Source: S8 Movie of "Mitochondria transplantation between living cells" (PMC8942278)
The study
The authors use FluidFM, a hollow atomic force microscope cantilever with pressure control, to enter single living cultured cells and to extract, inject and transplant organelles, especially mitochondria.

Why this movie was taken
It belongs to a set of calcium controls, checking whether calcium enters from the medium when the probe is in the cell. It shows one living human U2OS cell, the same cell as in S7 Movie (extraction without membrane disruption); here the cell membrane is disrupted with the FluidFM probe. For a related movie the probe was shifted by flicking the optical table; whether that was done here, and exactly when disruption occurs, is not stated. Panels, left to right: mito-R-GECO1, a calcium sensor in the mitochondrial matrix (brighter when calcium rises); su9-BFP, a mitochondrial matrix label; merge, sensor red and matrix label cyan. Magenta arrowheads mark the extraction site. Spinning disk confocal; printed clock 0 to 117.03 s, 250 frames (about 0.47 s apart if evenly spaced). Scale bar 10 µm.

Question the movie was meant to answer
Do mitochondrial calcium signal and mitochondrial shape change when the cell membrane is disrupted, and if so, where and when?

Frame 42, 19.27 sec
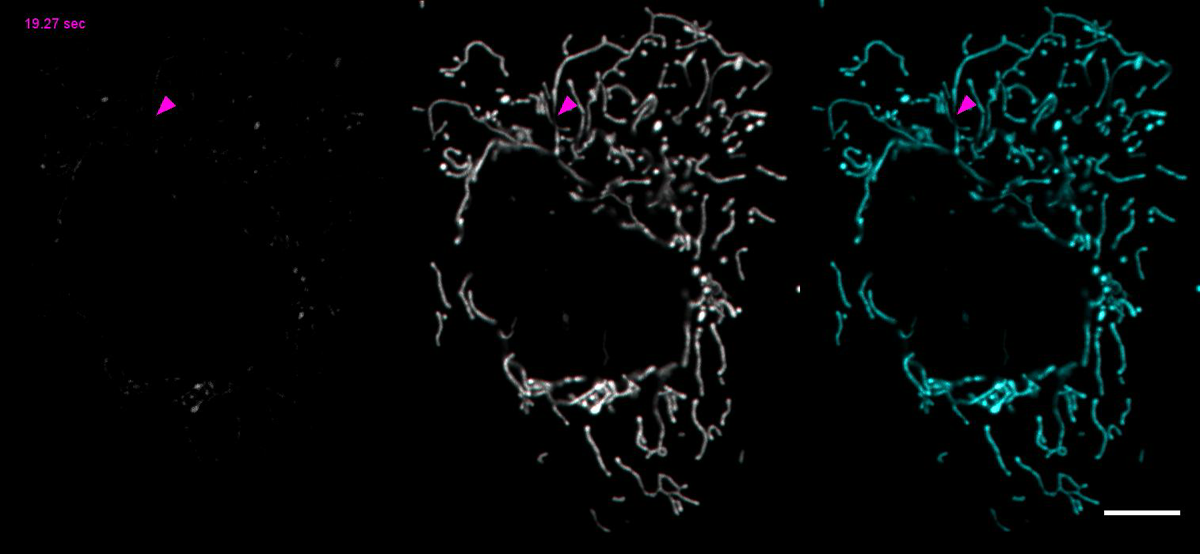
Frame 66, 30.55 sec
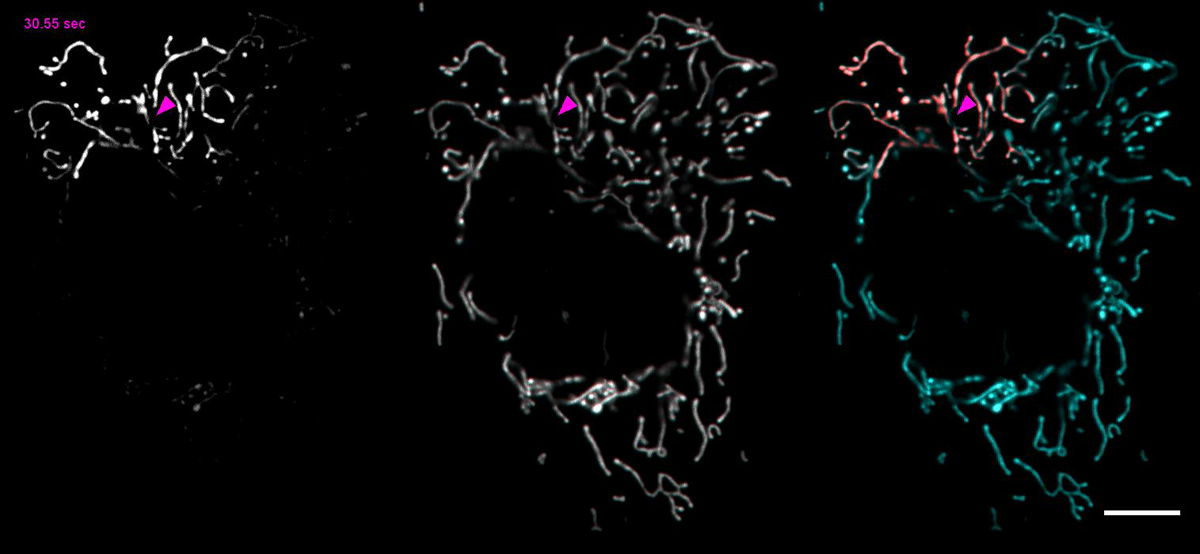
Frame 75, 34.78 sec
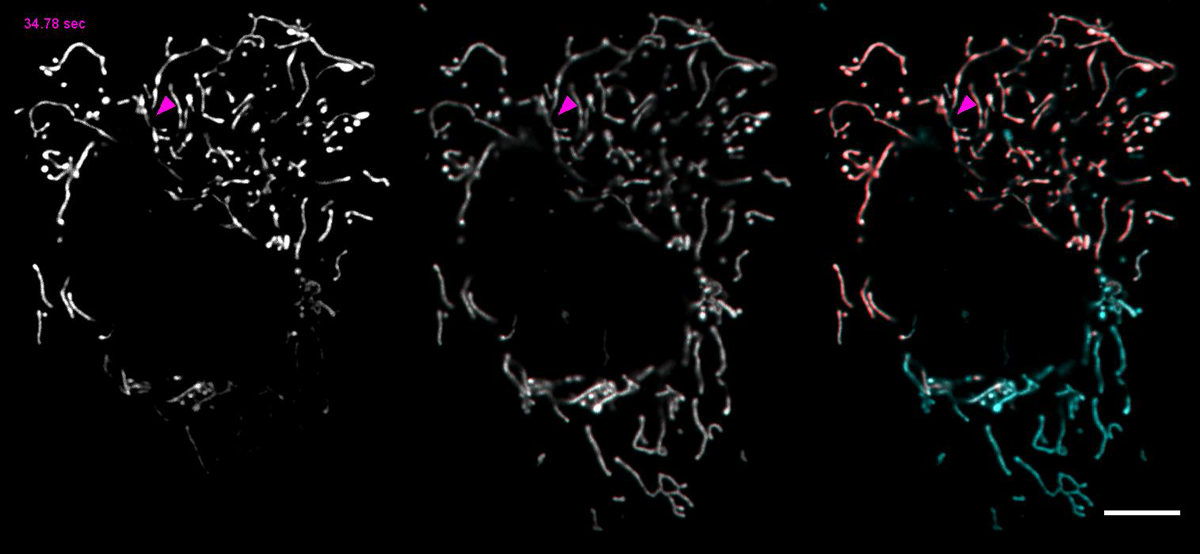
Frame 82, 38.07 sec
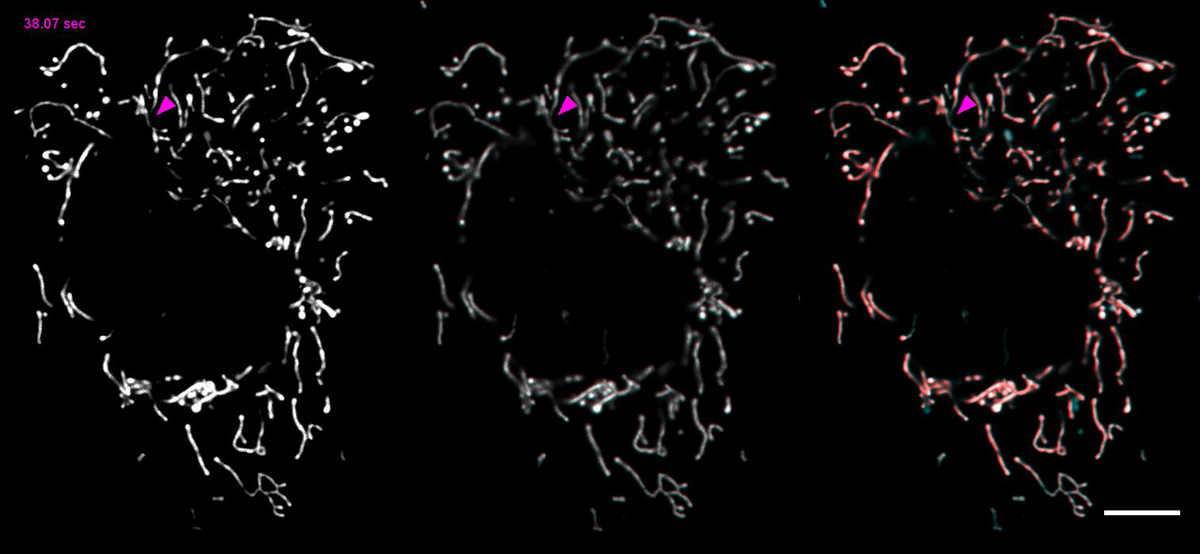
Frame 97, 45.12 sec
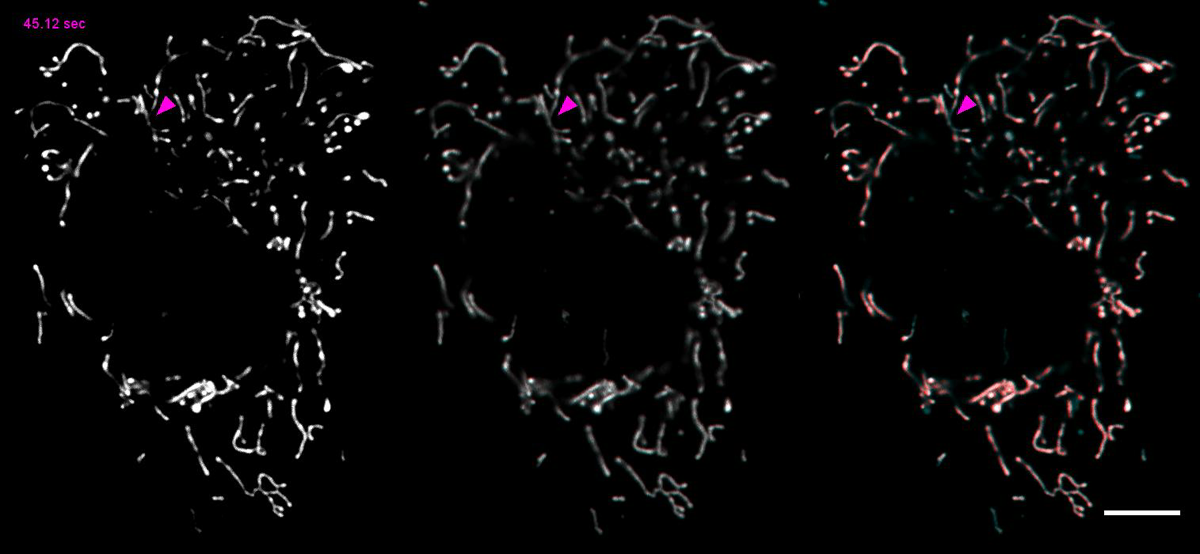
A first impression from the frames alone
Calcium runs along one continuous tubule ahead of the cytosolic front. Frames: at frame 57 the long tubule is loaded far from the site while mitochondria beside its distant stretch remain dark; separate mitochondria at that distance load about 4-6 s later. The notes describe a gradient along it reaching about 12 µm within 2.4 s. Inference: the continuous matrix probably conducts calcium taken up at the wound, so a connected mitochondrion acts as a calcium cable. The dark neighbours also suggest that the loaded tubule does not quickly release enough calcium to load others. A lower uptake threshold in this tubule is the main alternative.

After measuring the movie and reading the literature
Wound calcium fills one probe-touched mitochondrion first
In the one cell filmed, when a probe tore the membrane, one long mitochondrion running through the probe site filled with calcium signal from the probe outward in about two seconds, while separate mitochondria beside its far half mostly stayed dark for about three to four more seconds.

What the claim still lacks comes first. Matrix conduction needs a continuity test, a cytosolic calcium sensor and a uniporter block, and none can be run on this movie. The event is 1 tubule in 1 cell, and 0 of 3 other movies repeat it; only S9 could have, and it did not.

What is seen is clear. A long tubule runs through the probe site. At frame 32 (14.6 s) the mitochondria at the tip shift abruptly and the tubule becomes gapped or squeezed there. That the probe moved then is inference, although S1 Text says it was displaced by hand. Nine seconds later signal appears in the tubule beside the probe and moves outward. Half-rise is 24.2 s near the probe and 26.0 s at 15-18 µm, about 8 µm/s. Fast loading stops at 18.7 µm, and the next mitochondrion rises about 4.3 s later. A spur with its base 0.85 µm away lags about 3.5 s. Neighbours within 3 µm of the distal half lag by a median 4.2 s, and 0 of 153 other skeleton pixels at 11-13 µm from the probe rise before 28.55 s. Drift and misregistration cannot explain this. The display saturates, so times are usable and amounts are not.

What speaks against a simple cable is also in the data. Mitochondria close to the probe start almost with the tubule, and within 4 µm one neighbour site lags only 0.96 s. The arrival curve fits a line as well as diffusion. Same-object timing is not generally tighter than between-object timing (15 objects, p=0.45). Of six other traced mitochondria, one arc rises nearly at once and two long ones load slowly.

I still favour, at about 60%, calcium entering this organelle near the wound and spreading in its matrix, because it fills outward, stops at its own tip and leaves close neighbours dark. A lower uptake threshold in this tubule is the main rival, at about 25%. The entry route is unresolved; kept BFP argues against a gross rupture only. Dark neighbours show at most that any release was below their detection.

The paper describes S8 as radial spread, and its calcium figure does not show S8. The nearest paper opened reports wound-centred mitochondrial calcium waves at similar speed in worm epidermis (PMC13655164). What is left as new is one organelle leading its neighbours, seen once.

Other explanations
1. Lower uptake threshold in this tubule, responding to a low, unseen cytosolic front (about 25%). For: no cytosolic sensor; it too would stop at the organelle's end; contact could have sensitised this organelle; near-probe mitochondria start almost together with it; the arrival curve is not specifically diffusive. Against: needs a hidden front at about 8 µm/s that 0 of 153 other skeleton pixels at 11-13 µm report before 28.55 s.
2. Cytosolic or ER-guided calcium alongside the tubule (about 10%). For: invisible here. Against: the spur base 0.85 µm away lags about 3.5 s; sharp stop at the tip.
3. Non-calcium sensor change, such as matrix pH (about 4%). For: pH flashes spread between contiguous mitochondria (PMC3981180); sensors of this type are pH sensitive (established knowledge). Against: sustained, saturating rise, later shared by the whole cell.
4. Imaging artefact (about 1%). Against: drift at most 0.2 px; BFP steady in the tubule while the sensor rises from near zero to over 200.

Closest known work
Nearest opened: PMC13655164 (passages). Mitochondrial calcium uptake waves spread from a laser wound in C. elegans epidermis at 7.3 µm/s and need MCU-1 for the fast phase. Same: wound-centred mitochondrial calcium wave at a similar speed. Differs: population-level wave; the passages read do not describe one organelle filling ahead of its neighbours. That single-organelle lead is what is left as new here, n=1.
PMC8942278 (source, opened): same movie, radial spread only.
PMC3981180 (opened, passages): pH and potential flashes spread between contiguous mitochondria without matrix mixing; not calcium.
PMC13079940 (opened, passages): theory of diffusive spread in mitochondrial networks; mentions calcium tunneling.
PMC1305047 (not opened; title seen in that paper's references): limited intramitochondrial calcium diffusion, which by title points against easy conduction.
Szabadkai et al. 2004, Drp1 division blocks intraorganellar calcium waves (from memory; searched, not found): a lead, not tested.

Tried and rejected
Against or null: same-object versus between-object timing, 15 objects, p=0.45; S9 kymographs show no clean front and some far-end-first rises; linear fit no worse than diffusion; minimum neighbour lag falls to 0.96 s within 4 µm; long-left and lower-left mitochondria load slowly along their length. Within S8, 1 of 6 other traced mitochondria, a 13 µm arc, rose nearly at once (0.02 s/µm), consistent with conduction but not proof; the 'right' trace there has an outlying first point and was not used.
Not usable: cytosolic haze as a stand-in sensor, because background is clipped near zero.
Rejected: spur as a connected branch, since it lags about 3.5 s; gross matrix rupture, since BFP is kept. A first S9 kymograph crashed and was redone.

